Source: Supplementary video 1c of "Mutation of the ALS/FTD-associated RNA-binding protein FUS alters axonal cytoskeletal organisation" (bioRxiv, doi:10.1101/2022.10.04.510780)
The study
The authors express human-disease-related forms of FUS in Xenopus laevis embryos and examine the cytoskeleton, mechanical properties and branching of retinal ganglion cell (RGC) axons. The forms are wild-type FUS, the ALS-associated mutant FUS(P525L), and FUS(16R), an artificial mimic of the hypomethylated FUS found in FTD, with sixteen added arginines.

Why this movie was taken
It is one of a set showing the FUS constructs in live axons. By the caption, this one is FUS(16R). mRNA for the GFP fusion was injected into both dorsal cells at the four-cell stage; eye primordia were cultured at stage 33-34 on laminin and filmed after overnight outgrowth. Single panel, greyscale; the signal is taken to be GFP, reporting where FUS(16R) is. The caption gives one frame per second for one minute, played at 5x, but this file has only 30 frames, so its exact timing is unsure. No clock is printed. Scale bar 5 µm.

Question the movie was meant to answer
How is GFP-tagged FUS(16R) distributed in a live RGC axon, and does its distribution change during the recording?

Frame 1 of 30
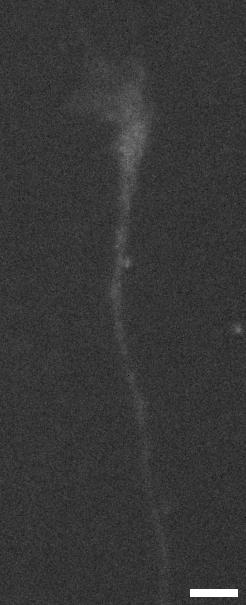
A retinal ganglion cell from a Xenopus embryo has extended its axon across laminin, with a growth cone at the tip that steers by remodelling actin at its edge and microtubules in its core. Such axons also carry mRNAs in RNA–protein granules and translate some of them locally, far from the cell body. FUS, a mostly nuclear RNA-binding protein, is also found in axons. Other work shows that it condenses partly through contacts between its arginines and tyrosines, which arginine methylation weakens. FUS(16R) adds arginines to mimic the hypomethylated state, so the movie asks whether the GFP fusion stays dispersed in the axon or gathers into granules, and whether these move.

At the start, FUS(16R) has reached the whole visible axon and its growth cone, mostly as a faint, continuous signal. It is strongest in the growth cone's centre and neck and fades into the thin, fan-like periphery. Much of that gradient probably reflects cytoplasmic thickness rather than true enrichment. A small spot sits against the shaft, roughly 12 µm behind the growth cone's bright core. It could be a FUS granule, a short side protrusion or adhering material; a similar spot lies well off the axon, so caution is needed. One frame cannot show mobility.

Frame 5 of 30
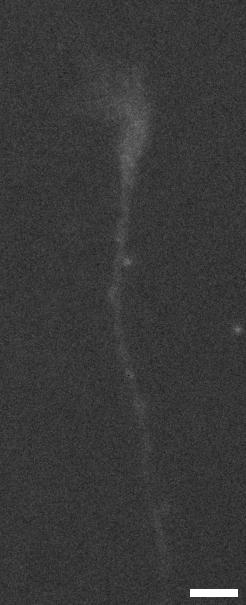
The growth cone begins to reshape while FUS(16R) stays mostly dispersed. A short lobe running ahead of the core dims faster than the core, its front edge falling back by about half a micrometre, and the core's distal half slims from about 3.3 to 2.8 µm. Uniform bleaching would not thin one region, so cytoplasm is probably leaving or flattening in the lobe, although a change in focus could add to it. The core itself loses about a fifth of its signal, more likely by GFP bleaching or focus drift than protein loss.

The spot beside the shaft holds its place. Fast motor-driven cargo often covers about a micrometre per second in other axons (PMC4893161), so a steady run should have carried it several micrometres. If it is a granule, it is probably paused or anchored, but the off-axon spot is just as still, so immobility does not settle its identity. The shaft looks slightly more beaded, with a faint spot about 11–12 µm further back toward the cell body. It recurs in successive frames, which noise alone would rarely do, so it is a small FUS accumulation or a thicker stretch of axon. It does not show new condensation.

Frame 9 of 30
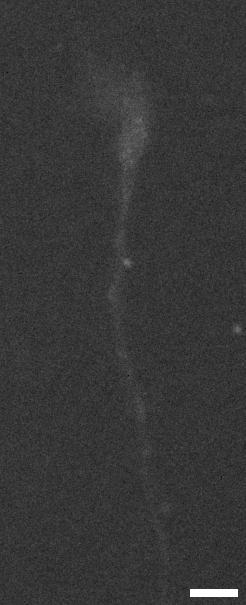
The growth cone keeps drawing its FUS(16R)-bearing cytoplasm into a more compact core. The lobe ahead of the core fades further relative to the core and its front edge falls back a few tenths of a micrometre more, while the fan to its side holds its signal better. The core's distal half stays slim, and the neck loses signal relative to the core, so the core stands out as a rounder bulb. The neck itself does not clearly narrow. Dispersed FUS(16R) probably follows the cytoplasm here, with actomyosin contraction, microtubules and organelles shaping the lobe and core, none of which is labelled. A change in focus could contribute.

A compact patch at the core's distal edge now stands well above the noise in frame after frame, and lies a few tenths of a micrometre further forward than when it was first faintly present. It may be a granule or cytoplasm packed around an organelle. The faint spot about 11 µm back on the shaft dims but is still found close to its old place, so it is a lasting feature of the axon. The spot beside the shaft has not moved, and nothing shows fast directed transport or new condensation.

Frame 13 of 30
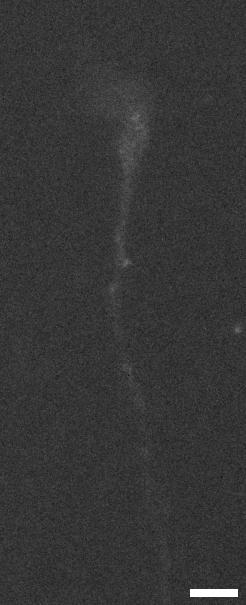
The growth cone's core and parts of the shaft appear to creep forward together. The compact patch at the core's distal edge persists and advances by about 0.2 µm, and the texture of the whole core shifts the same way. A faint swelling on the shaft about 3.4 µm behind the side spot moves some 0.6 µm toward the growth cone. The side spot and the off-axon spot do not move, so this is not drift of the stage. Other axons move their microtubules and docked organelles forward in bulk as they elongate (PMC5544698), and the same could be happening here, although tension straightening the axon would look similar.

This makes the distal patch more likely to be a real structure in the core, either a FUS-containing granule or cytoplasm crowded around organelles. Nothing shows it forming by condensation. The spot about 11 µm back on the shaft is the one already present, a little nearer the growth cone, and has taken no retrograde step.

The lobe ahead of the core keeps losing signal relative to the core, while the core again tapers more smoothly into its neck. The bulb shape is therefore changeable, whereas the thinning of the lobe continues.

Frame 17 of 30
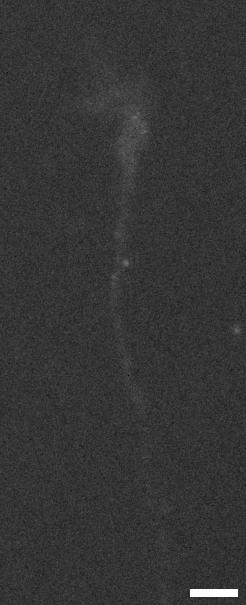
FUS(16R) stays mainly dispersed, and several of its weak spots keep creeping forward together. The swelling just behind the side spot passes through intermediate positions and ends about 0.7 µm nearer the growth cone; another spot, just ahead of the side spot, advances about 0.5 µm; and the one about 11 µm back advances by at least 0.3 µm. The side spot stays put. One granule stepping along a track would move alone, so a shared advance suggests the shaft's contents are carried forward in bulk, or that the axon is straightening under tension where it bends. At roughly 0.1–0.2 µm per second for the fastest, allowing for the uncertain frame timing, this is well below fast motor-driven transport.

The growth cone's core now holds two compact maxima. The patch at its distal edge persists, and a second, about 1.7 µm away along the core's side, grows more distinct. Both advance by about 0.2 µm with the core, which favours structures embedded in it, perhaps FUS-containing granules or cytoplasm crowded around organelles. They do not fuse, and nothing shows new condensation.

The lobe ahead of the core stops falling back. The thin periphery looks slightly more ragged, possibly from actin-driven reshaping.

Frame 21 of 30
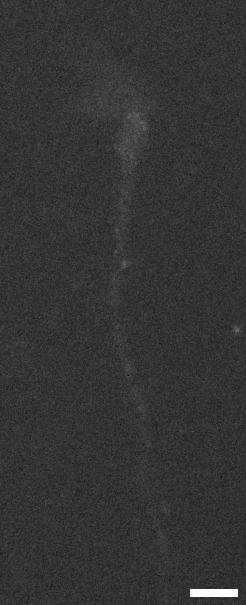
FUS(16R) stays dispersed along the axon while the growth cone's core goes on creeping forward, by about 0.2 µm. The patch at its distal edge broadens into a short band of two weak maxima, which fits cytoplasm folded around organelles and microtubules better than a single granule. The patch on the core's side dims and then strengthens again while shifting slightly forward, so it remains a candidate granule. A third compact spot, at the base of the core, is also followed through the interval. The core is set off from a dimmer neck.

On the shaft, the swelling behind the side spot slows almost to a stop and becomes dim, now about 1.8 µm behind it, and the spot ahead moves on another 0.3 µm. This supports a slow forward shift over the earlier flickering. The side spot stays put. A faint patch about 25 µm behind it also holds still, but it lies beside the axon, roughly 1.4 µm from its centre line. That makes it less likely to be an axonal swelling than a short protrusion or material on the substrate. The periphery flickers without further withdrawal or advance.

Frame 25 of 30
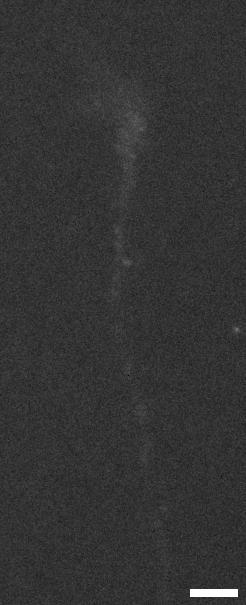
The shaft's contents nearly stop advancing: over this interval the weak FUS(16R) spots ahead of the side spot, just behind it and about 11 µm back stay within one or two tenths of a micrometre of their places. They are lasting features of this stretch of axon, either slight swellings or FUS held on organelles or RNA granules, and their earlier shared advance was a slow displacement that has now slowed. In other work on retinal axons most RNA granules were static or oscillating over two minutes (PMC6333918), so stillness alone is not unusual. The side spot shifts by only a few tenths of a micrometre, back and forth, as tethered material or localisation error would give, and the patch about 25 µm behind it, beside the axon, is equally still.

In the growth cone, the band at the core's distal edge blurs, the patch on the core's side stays compact, and the spot at the core's base moves forward another 0.1–0.2 µm. The core again grades into its neck. The shaft also softens at the end, so focus may contribute. The periphery shows no convincing advance or retraction, and nothing indicates new condensation.

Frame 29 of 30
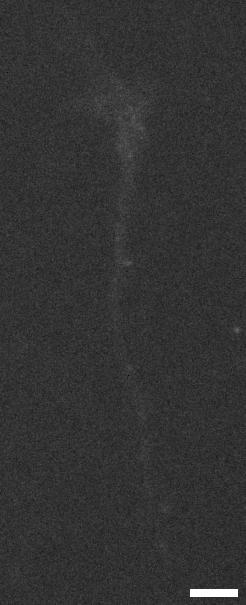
FUS(16R) nears the end of the recording mostly dispersed and still most concentrated in the growth cone's core, but less of it now lies in the lobe ahead of the core than at the start. The band on the core's distal edge briefly sharpens into an oblique streak 2–3 µm long, then breaks up and blurs, as a fold or ridge of thicker cytoplasm drifting through focus would. The patch on the core's side behaves differently: it stays compact and distinct at one end of the streak and outlasts it, so a granule or organelle-bound FUS remains possible there. The compact spot where the core meets its neck also persists, about a micrometre further forward than at the start.

The axon's weak spots hold their places, and the side spot does too, while the shaft around it has slid forward by over a micrometre since the start. The side spot is therefore probably attached to the laminin or to something else stationary, not carried within the shaft. Its elongation across the axon in the last frame could be noise.

Overall, no FUS(16R) condensation or fast directed transport is convincing here. With signal this dim, small or fast granules could be missed, and dispersed signal does not exclude assemblies below the resolution limit.

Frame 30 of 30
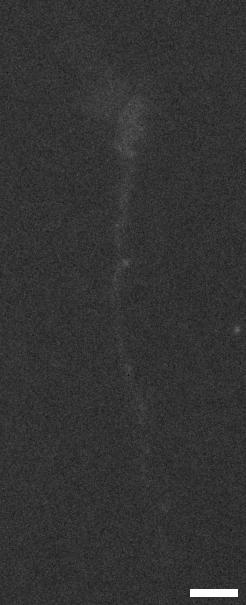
FUS(16R) stays dispersed over this single frame step, while the growth cone's core again shows as a rounded bulb set off from a slimmer neck. The shaft sharpens at the same moment, so a shift in focus or in image quality probably explains more of this than actomyosin contraction remodelling the core in a second or two. The spot where the core meets its neck is the one already followed through the core's slow advance, and now lies at one end of a short, uneven band along the core's base. That band could be cytoplasm crowded at the neck, where organelles and microtubules funnel in, but one frame cannot establish a new assembly.

The side spot is compact again and has not travelled, so its elongation one frame earlier was probably noise and does not identify it as a protrusion. The spot about 11 µm behind it also holds its place, leaving the case against fast directed transport intact. A slow creep of a few hundredths of a micrometre per frame cannot be judged from one step.

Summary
FUS is a mostly nuclear RNA-binding protein that also enters axons, where RNA–protein granules carry mRNAs for local translation. Here FUS(16R) fills the retinal axon and growth cone as a largely continuous signal, strongest in the core, where the cytoplasm is probably thickest. The 30 frames may span about 30 s to one minute, so times are approximate.

From frame 1 (0 s) to about frame 15 (14–28 s) a lobe ahead of the core loses signal relative to the core and its front edge falls back about 1.2 µm; it then holds. The core's distal half slims by frame 9 (8–16 s) and stays slim. Meanwhile the core's contents creep forward by about 1 µm through frame 30 (29–58 s). Weak shaft spots advance by about 1–1.7 µm; those behind the side spot do so mainly before about frame 20. A spot beside the shaft stays put. The dispersed signal falls by about half, probably through bleaching with some focus drift. The outline of the core and neck fluctuates between bulb and taper.

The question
FUS(16R) is distributed along the whole visible axon, mostly dispersed and strongest in the growth cone's core, with a few faint spots (frames 1, 9, 17, 25 and 30). Its broad distribution is stable, apart from a modest loss from the leading lobe (frames 1–13) and a slow forward creep of features in the core and shaft (frames 9–30). I could follow no fast directed transport, fusion or new condensation.

The movie answers partly. Dim, noisy signal could hide small or fast granules. Other work found more FUS granules in live Xenopus distal axons expressing FUS with added arginines (PMC5927716); one axon without a volume marker cannot confirm or contradict that, or show whether FUS(16R) is enriched.

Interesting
1. Spots in the core and shaft move forward together (frames 5, 13, 17 and 29) while the side and off-axon spots stay fixed, which excludes stage drift. The core advances at about 0.02–0.04 µm per second, or 70–145 µm per hour. That is at or above the upper end of the 1–100 µm per hour given for bulk translocation in other axons (PMC5544698), so a brief pull by the growth cone or straightening of the axon is also possible. Confidence in the movement is moderate to high; in its cause, low. Speckle-labelled tubulin, docked mitochondria and longer filming would test this.

2. The side spot is left behind as the shaft slides past (frames 1 and 29), and the patch about 25 µm further back lies beside the axon and is equally still. Adhering material or a substrate-attached protrusion now looks more likely than a granule inside the shaft. Fading does not decide it: the side and off-axon spots lose roughly 40–45% of their signal, only slightly less than the dispersed FUS. Confidence is moderate. A membrane marker, a second channel and uninjected axons would test this.

3. Two compact spots, on the core's side (frames 9–29) and at its base (frames 1–30), persist and move with the core. They could be FUS granules or FUS around organelles. Confidence that they are real is moderate; their identity is unknown. Co-imaging RNA, late endosomes and a volume marker would separate these.

